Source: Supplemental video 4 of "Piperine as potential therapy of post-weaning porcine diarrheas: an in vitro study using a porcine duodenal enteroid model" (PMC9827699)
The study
The authors grow enteroids (mini-guts) from duodenal crypts of weaned piglets and use them to test what piperine, a black pepper alkaloid, does to processes linked to post-weaning diarrhea, including fluid secretion. In the secretion assay, the area of 3D enteroids is measured over time.

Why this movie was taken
It is one of the comparison conditions of that assay. 3D enteroids embedded in Matrigel in a 48-well plate were given CFTRinh-172 (20 µM, an inhibitor of the CFTR chloride channel) for 1 h, then forskolin (5 µM, an adenylate cyclase activator) was added. No piperine is listed for this condition. Single grey-scale panel, apparently transmitted light with no fluorescent marker; many objects lie out of focus. One image every 5 min; the printed clock (h:mm:ss) runs from 0:00:00 to 3:00:00. Time zero is probably about when forskolin was added, but this is not stated. Scale bar 1000 µm. The treatment is known from the file order and caption, not from a label in the frames.

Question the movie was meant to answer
How does the size of the enteroids behave over 3 h of forskolin when CFTRinh-172 is present?

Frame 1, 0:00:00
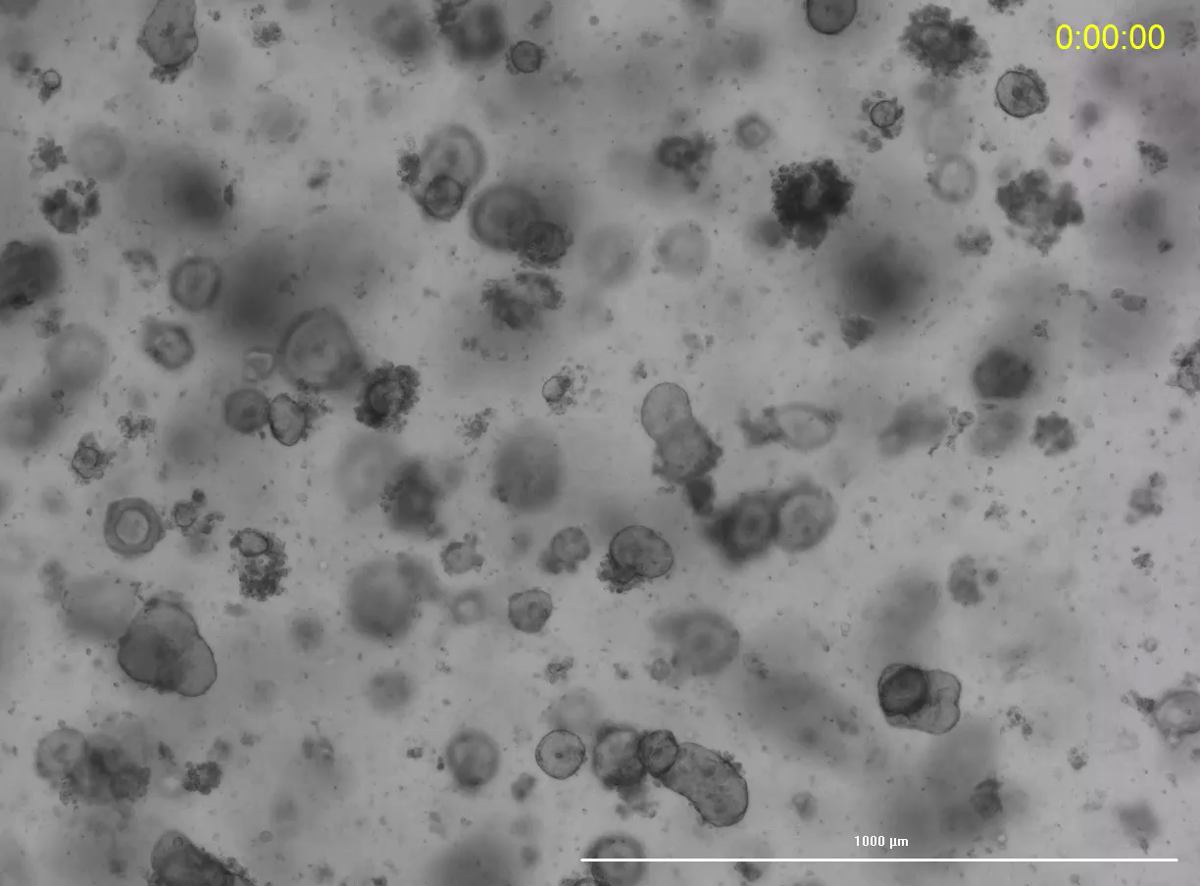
Each enteroid is a closed sac of duodenal epithelium grown from piglet crypt stem cells. In Matrigel such sacs normally face their apical membranes inward, so whatever the cells secrete is trapped in the lumen. Forskolin makes adenylate cyclase raise cAMP, and protein kinase A then opens apical CFTR. Chloride, loaded across the basolateral membrane largely by NKCC1, leaves into the lumen, sodium and water follow, and the sac inflates. Enteroid area therefore reports net fluid secretion. Here CFTRinh-172 has had an hour to block that exit, so the test is how much swelling remains when cAMP rises. Residual swelling could mean incomplete block or another anion route.

At the start, many enteroids are already rounded sacs: small cysts, roughly 80 µm across, and larger lobed or elongated ones approaching 200 µm. The cyst beside the large lobed enteroid shows a thick wall around a small pale lumen. Most others are evenly grey inside a sharp outer edge, so the focal plane does not yet reveal their wall thickness or how much fluid they hold. Any baseline filling probably reflects secretion during culture before the inhibitor was added. Dark, ragged clusters are probably dying enteroids or shed cells, unlikely to secrete well. Sharply outlined cysts will be the most reliable gauges, since defocus blurs the edges of deeper ones. One frame cannot yet show whether any are swelling.

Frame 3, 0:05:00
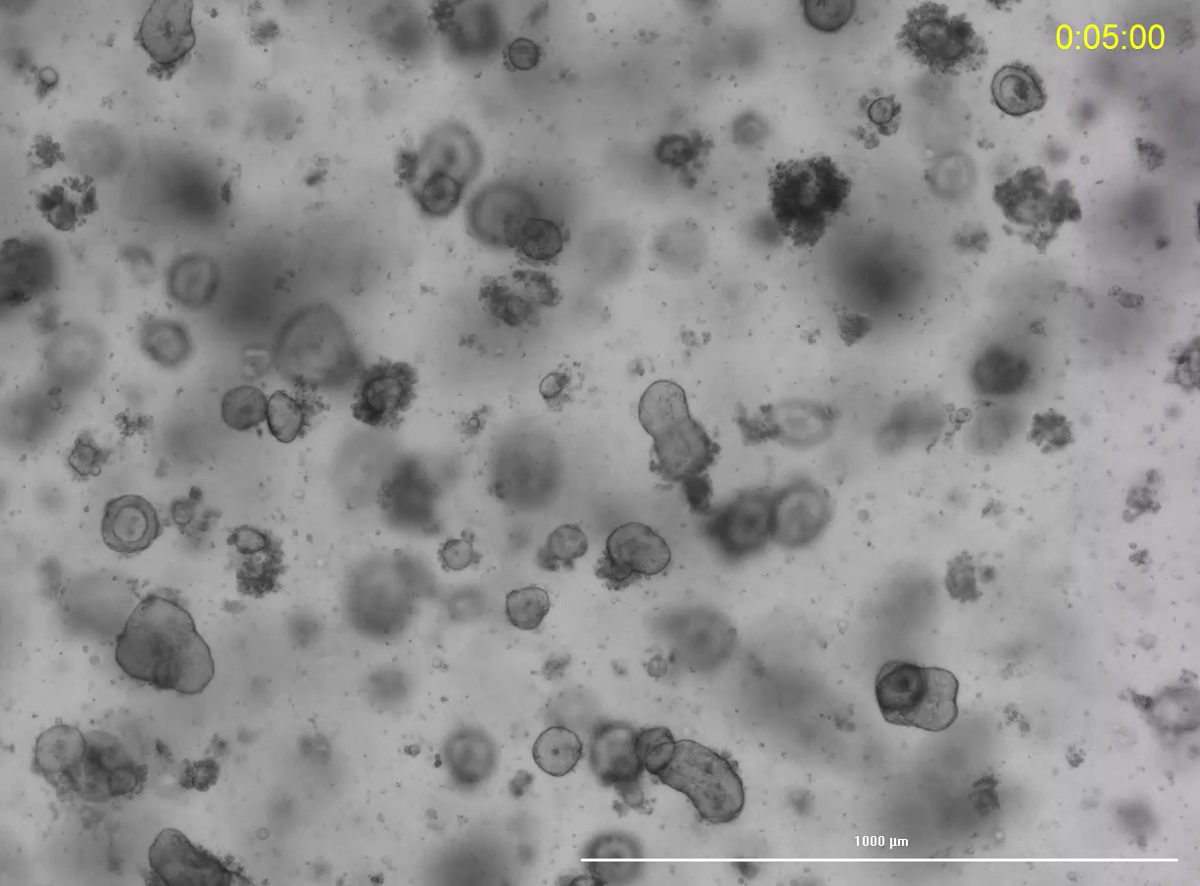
The enteroids show no measurable net fluid gain in these first five minutes. The isolated thin-walled cyst beside the elongated enteroid is still about 80 µm across, and the elongated and lobed enteroids keep their outlines. The whole field has moved together by a few micrometres with a slight change of focus, which sharpens some walls and reveals inner rings, so the apparent wall thickening in a few cysts should not be read as epithelial remodelling.

This fits CFTR block, but does not yet demonstrate it. cAMP probably rises within minutes of forskolin, yet water must accumulate before a sac visibly expands, and in other intestinal organoids swelling with working CFTR usually becomes clear over tens of minutes. An area gain of a few percent would also be missed here. The cysts have not collapsed either, so the epithelium is still holding the fluid it had at the start.

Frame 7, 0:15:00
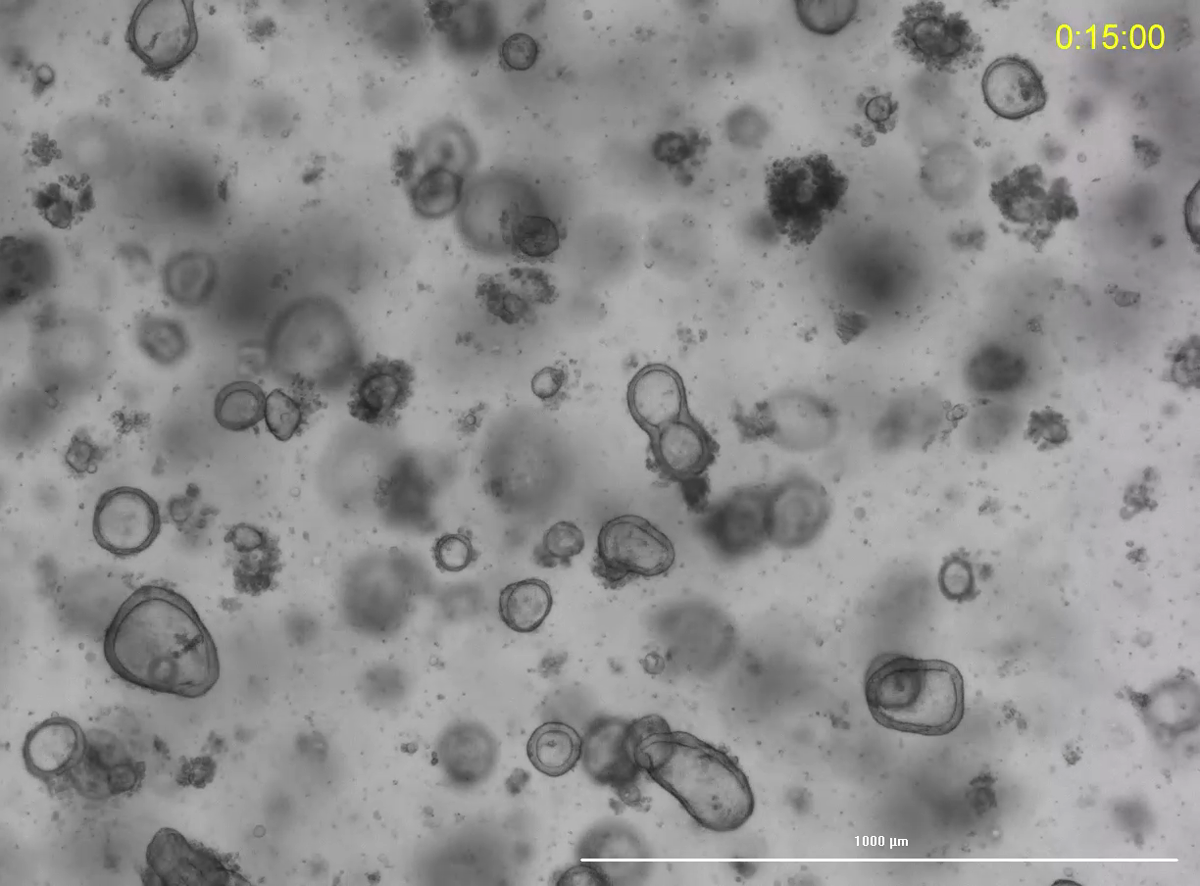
The living enteroids are now gaining fluid despite CFTRinh-172. The thick-walled cyst near the large lobed enteroid widens from about 95 to 110 µm, roughly a third more area, as its lumen broadens. The lobed enteroid loses its notch and rounds out. The twin-lobed one shows two rounded lumens, with a dark band of epithelium across the neck, so the two may be filling as separate compartments or through a narrow opening. The dark, ragged clusters keep their size, so magnification or defocus does not explain the growth. Growth is already slight at 10 min and clearer by 15 min.

Anion secretion, with sodium and water following, is probably driving this. The inhibitor may block CFTR incompletely, or chloride and bicarbonate may leave by other apical routes. In the study's companion movies, sacs given forskolin alone start to swell after a similar lag, while vehicle-treated sacs stay the same size. The swelling here is therefore a response to forskolin, though one well cannot show how much the drug prevents.

The stillness at 5 min was thus at least partly lag rather than CFTR block.

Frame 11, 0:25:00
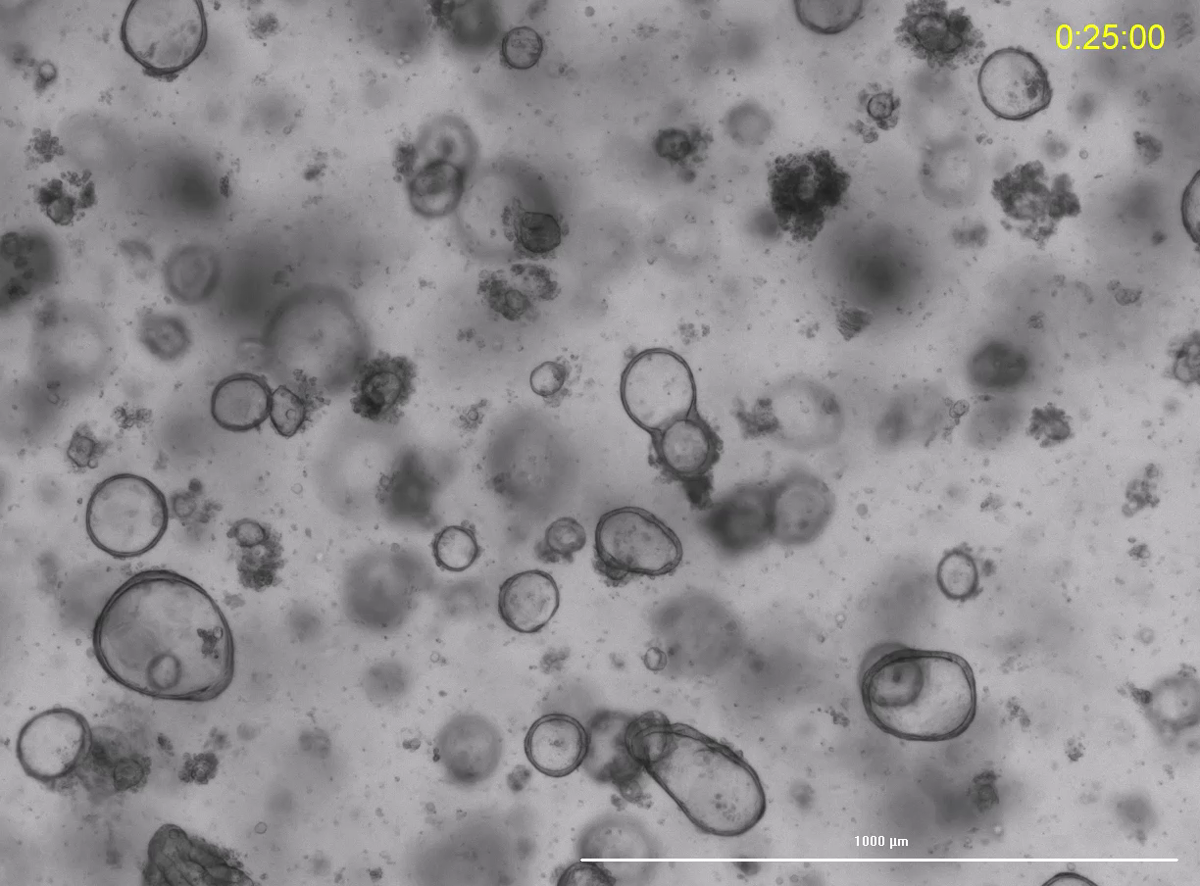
The epithelium keeps secreting, and the inflated sacs are now stretching their own walls. The round cyst beside the large enteroid widens from about 110 to 140 µm, roughly half again in area, and the large enteroid gains a little over half. Their walls thin as the lumens grow. Cell division cannot supply that much epithelium in ten minutes, so existing cells are probably flattening and spreading under luminal pressure. Tight junctions must be largely holding, because no sac is seen to empty.

The response is uneven. The upper lobe of the twin enteroid balloons while its debris-covered lower lobe changes much less. A dark band still crosses the neck and is sharper than at 0:15, so the two lumens probably do not communicate freely; the lower wall may also be stiffer. The angular sac beside another growing cyst also stays small, perhaps because it leaks or secretes little.

This sustained gain makes complete block of secretion unlikely. CFTR may be only partly inhibited: in human airway epithelium, surface mucus weakens CFTRinh-172 (PMC12072236), and mucus in these closed lumens could do the same. Another anion pathway also remains possible.

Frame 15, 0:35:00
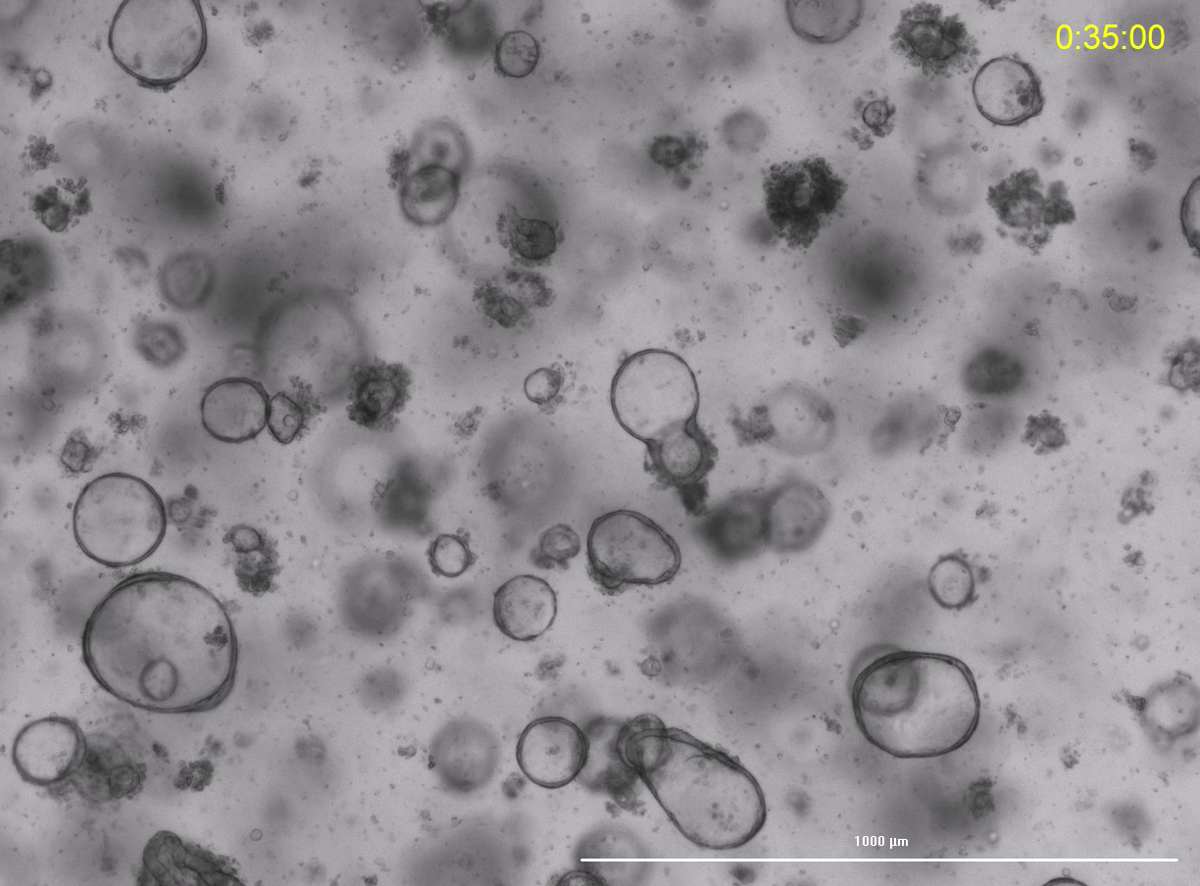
The responding enteroids are still accumulating fluid, but the first sacs now lose some. The round cyst beside the large enteroid widens from about 140 to 155 µm, roughly 25% more area after gaining about half in the previous ten minutes, and the large enteroid adds about 20%. Rising tension in the stretched wall and surrounding Matrigel may now oppose filling, or net secretion may be falling; area alone cannot separate these. The flat lower side of the double-walled enteroid bows outward, as expected from internal pressure.

The debris-studded cyst and the cyst with internal debris both fill until 0:30, then lose roughly 15–20% of their area by 0:35. Their walls thicken as stretched cells recoil. The cyst below the large enteroid also slips back by 0:30 before regaining a little. Quick loss straight after filling suggests a leak through opened junctions or a small tear under tension, rather than weak secretion, though no breach is visible. Pig enteroids are known to burst and swell again in such assays (PMC8235647).

In the twin enteroid, the dark band between the lumens fades and the upper wall flares smoothly into the lower lobe, so the neck is probably widening and joining the two lumens.

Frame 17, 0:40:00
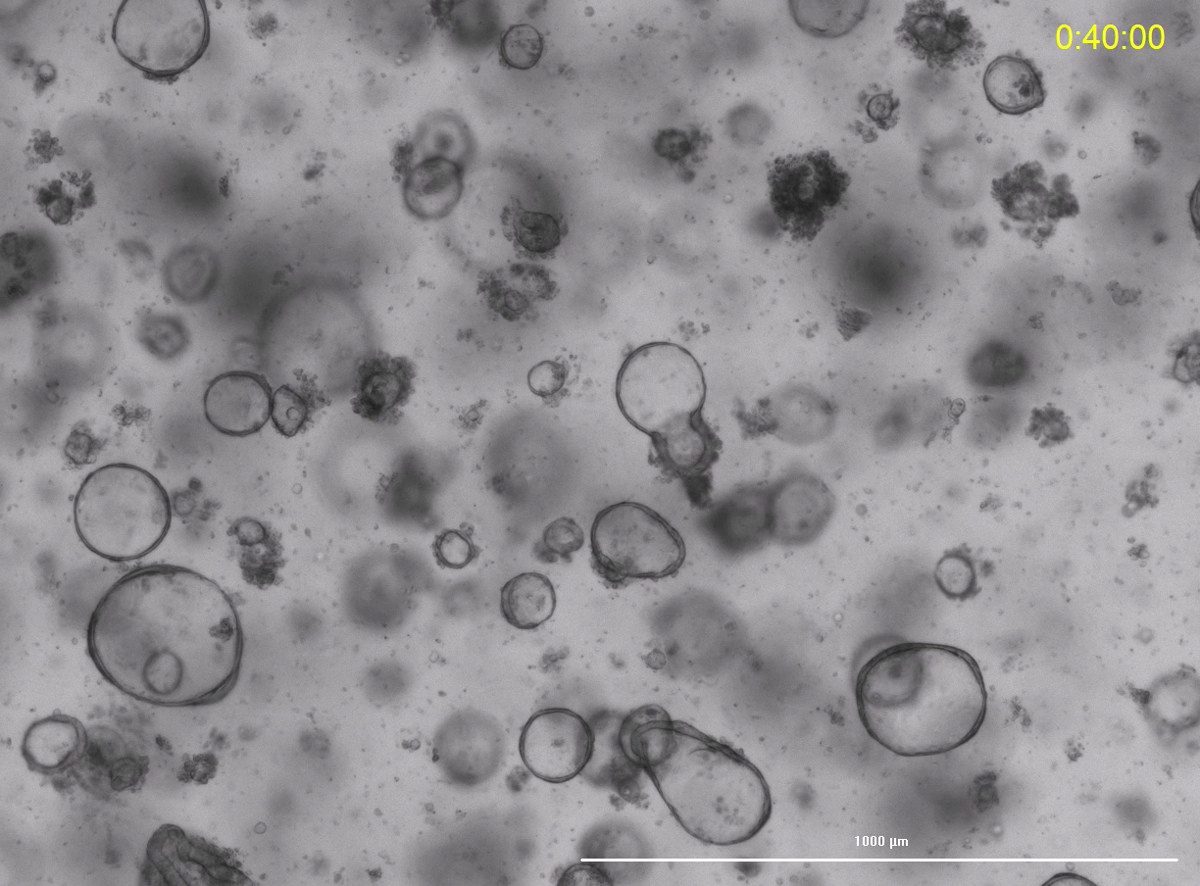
Fluid loss is spreading to more enteroids while others still gain. The isolated cyst below the small debris-studded ones shrinks from about 105 to 92 µm, roughly a quarter of its area in five minutes. The cyst with internal debris, already past its peak, loses a similar share, and the cyst below the large enteroid also narrows. Their outlines stay sharp, and their walls look thicker, as expected when stretched epithelium recoils once pressure drops.

Such fast loss probably means a leak, perhaps a brief tear or opened junctions under tension. Net absorption seems less likely at this speed, though no breach or jet of fluid is visible.

Meanwhile, the round cyst beside the large enteroid, the double-walled enteroid and the cyst beside the elongated one gain a little under 10%, so secretion continues there. The large enteroid barely changes. In the twin enteroid, the band across the neck is almost gone and the upper lumen runs into the lower one. Average area may understate secretion once leaks begin.

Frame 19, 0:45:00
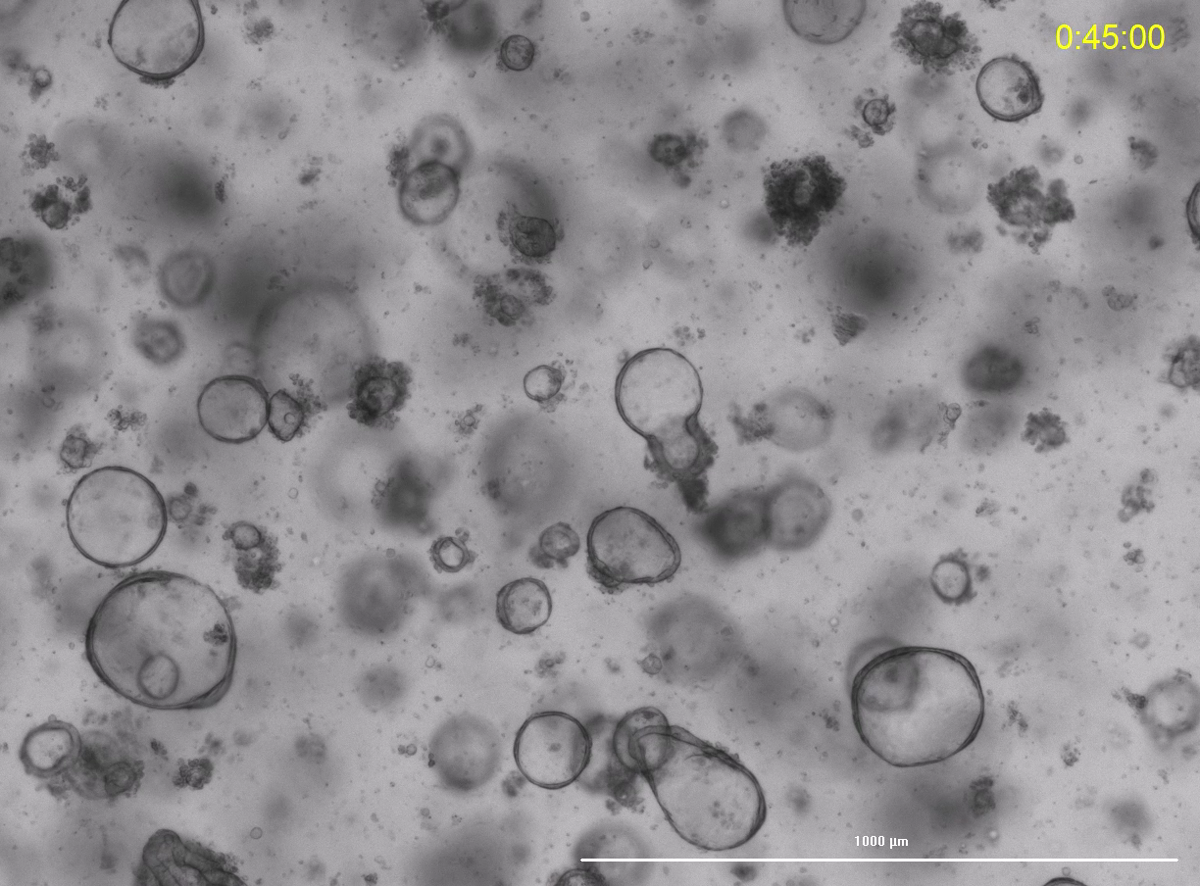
The epithelia now follow separate courses. Some sacs are still being filled: the round cyst beside the large enteroid reaches about 167 µm, and the double-walled enteroid and the cyst beside the elongated one again gain 5 to 10% in area. The large enteroid and the twin's upper lobe level off or shrink slightly, so inflow there no longer exceeds outflow.

Fluid loss has spread. A small cyst far above the twin enteroid drops from about 75 to 60 µm, over a third of its area, and the debris-studded cyst's lumen narrows as its wall thickens, the epithelium recoiling.

The isolated cyst that shrank by 40 min now holds steady near 92 µm, and the cyst with internal debris regrows by almost 20%. Loss that stops or reverses fits a brief leak that reseals, with secretion then refilling the lumen, better than steady absorption. Resealing itself is inferred, since no breach is visible.

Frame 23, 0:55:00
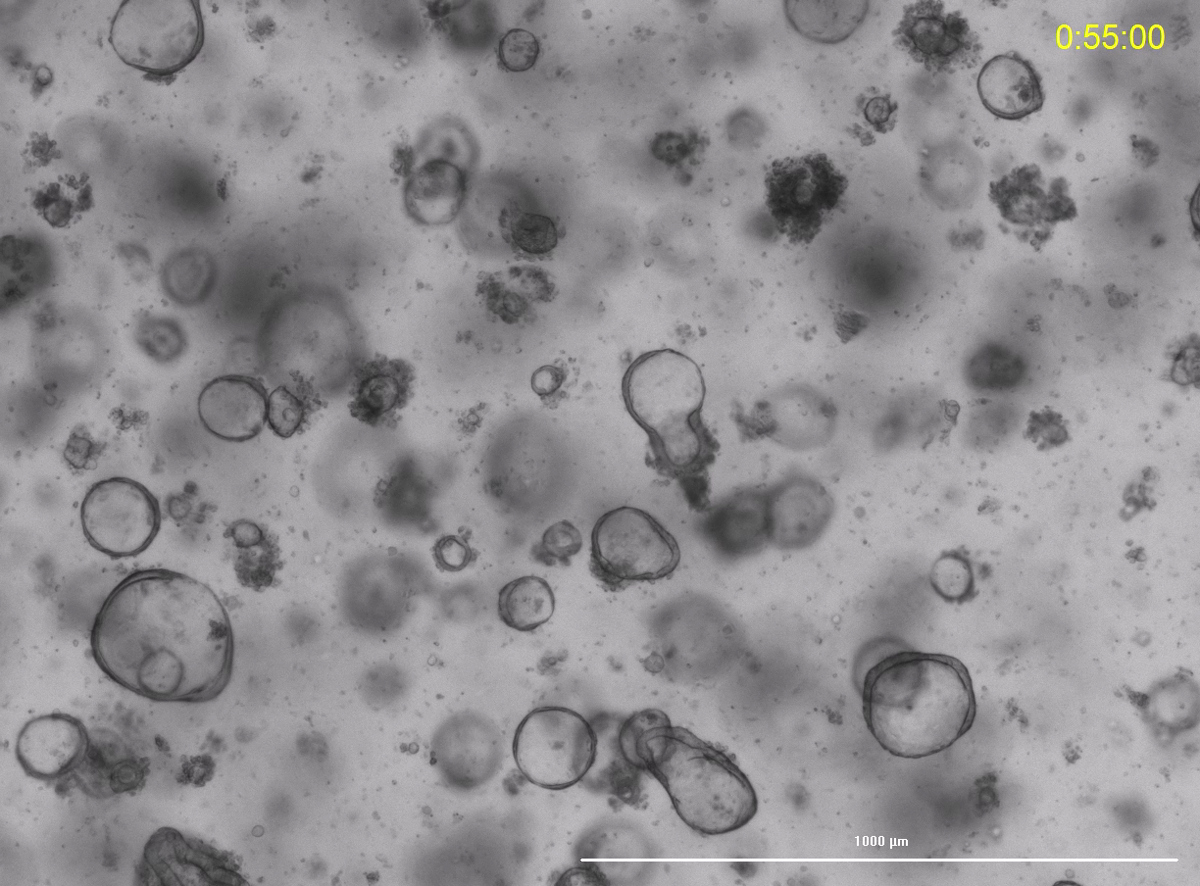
The most inflated epithelia are now losing fluid too. The round cyst beside the large enteroid drops from about 167 to 132 µm, roughly half its volume if spherical, mostly in the second five minutes. The double-walled enteroid holds its size until 50 min, then loses about a fifth of its area. As it shrinks its wall thickens and buckles, so stretched cells are probably recoiling rather than being shed. The elongated enteroid narrows and the large one loses about a tenth.

Secretion has not stopped everywhere. The small cyst far above the twin regrows from about 60 to 70 µm, the cyst below the large enteroid gains nearly half its area, and the one beside the elongated enteroid gains another 15–20%.

Sudden, unsynchronised losses followed by refilling strengthen the case for leaks that open under tension and reseal, though no breach is visible. The shrinkage therefore should not be read as delayed CFTR inhibition.

